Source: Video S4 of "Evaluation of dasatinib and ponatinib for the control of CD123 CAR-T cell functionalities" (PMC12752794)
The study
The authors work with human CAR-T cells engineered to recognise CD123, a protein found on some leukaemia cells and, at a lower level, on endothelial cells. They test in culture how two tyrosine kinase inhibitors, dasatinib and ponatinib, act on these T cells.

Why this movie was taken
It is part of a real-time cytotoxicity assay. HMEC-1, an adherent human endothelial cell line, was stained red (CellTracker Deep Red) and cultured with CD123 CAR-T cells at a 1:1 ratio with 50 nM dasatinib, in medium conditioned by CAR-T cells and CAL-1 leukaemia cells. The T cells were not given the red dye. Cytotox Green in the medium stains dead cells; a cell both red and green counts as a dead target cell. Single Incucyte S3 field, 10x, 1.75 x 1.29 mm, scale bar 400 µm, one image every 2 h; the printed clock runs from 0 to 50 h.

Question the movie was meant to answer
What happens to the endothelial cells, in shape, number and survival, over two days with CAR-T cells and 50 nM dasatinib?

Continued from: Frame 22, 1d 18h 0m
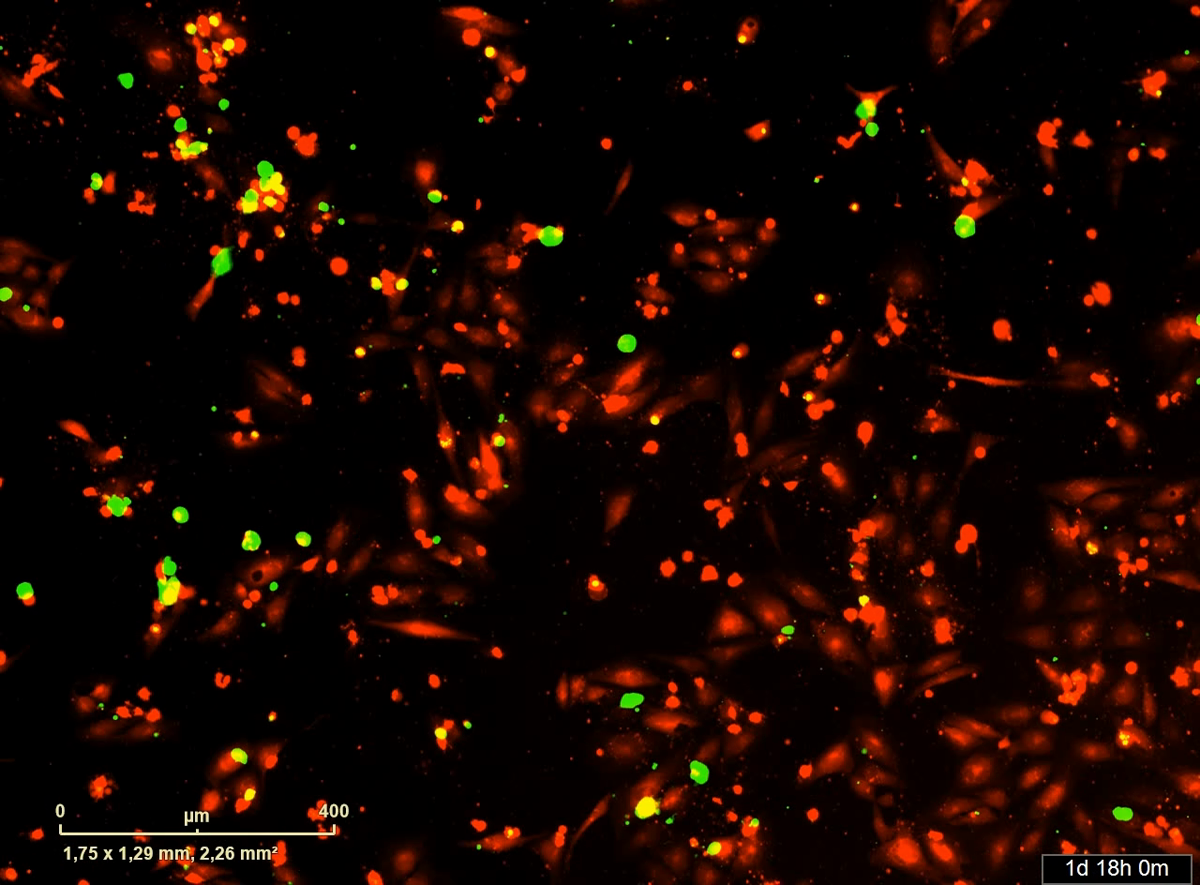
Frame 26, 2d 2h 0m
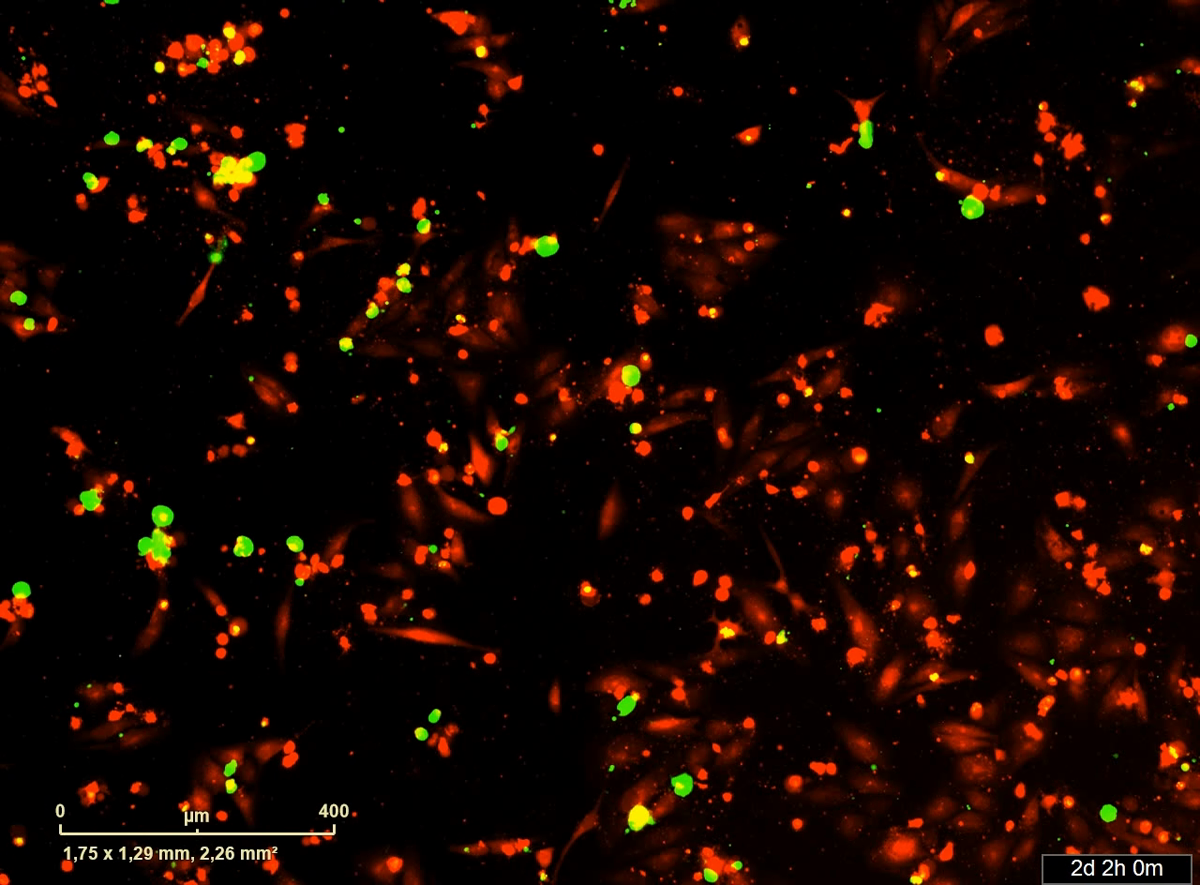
After two days the endothelium is a patchwork of survivors and contracted or fragmented remnants, and dye entry still lags behind loss of shape. A large round body, probably the former perinuclear-ring cell, excludes Cytotox from 34 h to 48 h, about doubling in area from 42 h; by 50 h it has shrunk and admits the dye. Swelling then rupture some 16 h after rounding fits secondary necrosis. At the left, the attached cell with the dark perinuclear spot gives way between 48 and 50 h to round bodies, a nearby spread cell becomes a short row of beads, probably apoptotic fragments, and older double-positive bodies swell as their CellTracker fades. The cluster nearest the right edge has lost much of its flat upper border. The upper-left clump compacts and becomes almost wholly double-positive.

Recovery continues: an elongated cell reappears by 44 h where a lobed mass lay, so that mass was probably loose bodies, and the crumpled upper-right cell appears elongated again, weakening the case for T-cell attack there. The large Cytotox-only aggregate crumbles, yet the spindle cell beneath it survives. Another Cytotox body settles on a bright cell that becomes lobed by 50 h; it is probably the dead, swollen endothelial cell from above the gap, so attack is unlikely.

Limited membrane rupture fits dasatinib restraining CAR-T killing, but this film alone cannot separate cytokines, drug effects and T-cell attack.

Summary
HMEC-1 cells hold a sheet together through integrin adhesions, actin and contacts with neighbours. CD123 CAR-T cells can attack them through Lck-dependent signalling, which dasatinib blocks. From 0 to about 18 h clustered cells flattened and joined, a few probably divided, and cover stayed near 20% of the field, so 50 nM dasatinib did not abolish spreading. Isolated compact cells shrank within the first 2 h, and by 10–20 h clustered cells also contracted, blebbed or fragmented, usually without Cytotox entry; some respread. From 24 h the sheet shrank steadily. Some rounded cells admitted Cytotox 2–16 h after rounding, which fits apoptosis followed by secondary necrosis, and several then swelled and lost CellTracker. By 50 h cover was about 13%; the upper-left and left-hand clusters were largely remnants, while dim, flat cells persisted mainly in the lower right. Undyed live T cells cannot be followed.

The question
Partly answered. Shape is clear: cells flattened, then many contracted into rounded or fragmented bodies (18, 32 and 50 h). Number is less certain, but area occupied by broad cells or sheets fell by over 40%, from about 18% to 10% of the field. Survival is mixed: many cells stayed attached and excluded Cytotox, and double-positive area reached only about 6% of CellTracker area. Cytotox understates death twice over, because collapsed cells stay dye-negative for hours and some double-positive cells later become Cytotox-only. In the matching film described as drug-free, broad cover fell by about two-thirds, starting within 2 h, and the double-positive share reached nearly 40%. That supports dasatinib restraining killing and argues against the drug as the main cause of contraction. It is one field per condition, and the untreated one began about a third sparser, so the size of the effect is uncertain; CAR-T contact and cytokines remain unseparated.

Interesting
1. Contraction was sometimes reversible: the fan-shaped pair seemed to recover at 14–16 h and the lower-left group at 18–20 h. Cytokine- or contact-driven actomyosin tension may precede commitment to death. A direct drug effect is another possibility: in HMEC-1 dasatinib activates RhoA–ROCK and impairs spreading (PMC5387130), yet 100 nM caused no detected apoptosis in lung endothelium over 24 h (PMC5962749). Moderately sure; cells could have been exchanged between images. Test with frequent imaging, a caspase-3/7 reporter and ROCK inhibition.

2. Cytotox-only bodies have mixed origins. One cell above the central gap was CellTracker-positive at 24 h, double-positive at 26 h and almost Cytotox-only by 42 h, while its area rose from about 140 to 640 µm²; two isolated cells on the left followed more slowly. Others, such as the upper-right body that grew from about 200 to 970 µm² beside surviving cells, could be dead T cells. Dead targets may therefore leave the double-positive count. Fairly sure of the conversion, unsure how common it is. Test with labelled T cells and CD3/CD31 staining.

3. Loss was regional: flat cover fell by about nine-tenths from its peak in the upper-left cluster and three-quarters in the left-hand one, both already richer in Cytotox-only bodies at 0 h, but by about a third in the lower right. Local T-cell density or endothelial density could explain this. Low confidence from one field; test by mapping labelled T cells across replicate wells, with endothelium-only and non-CAR T-cell controls.

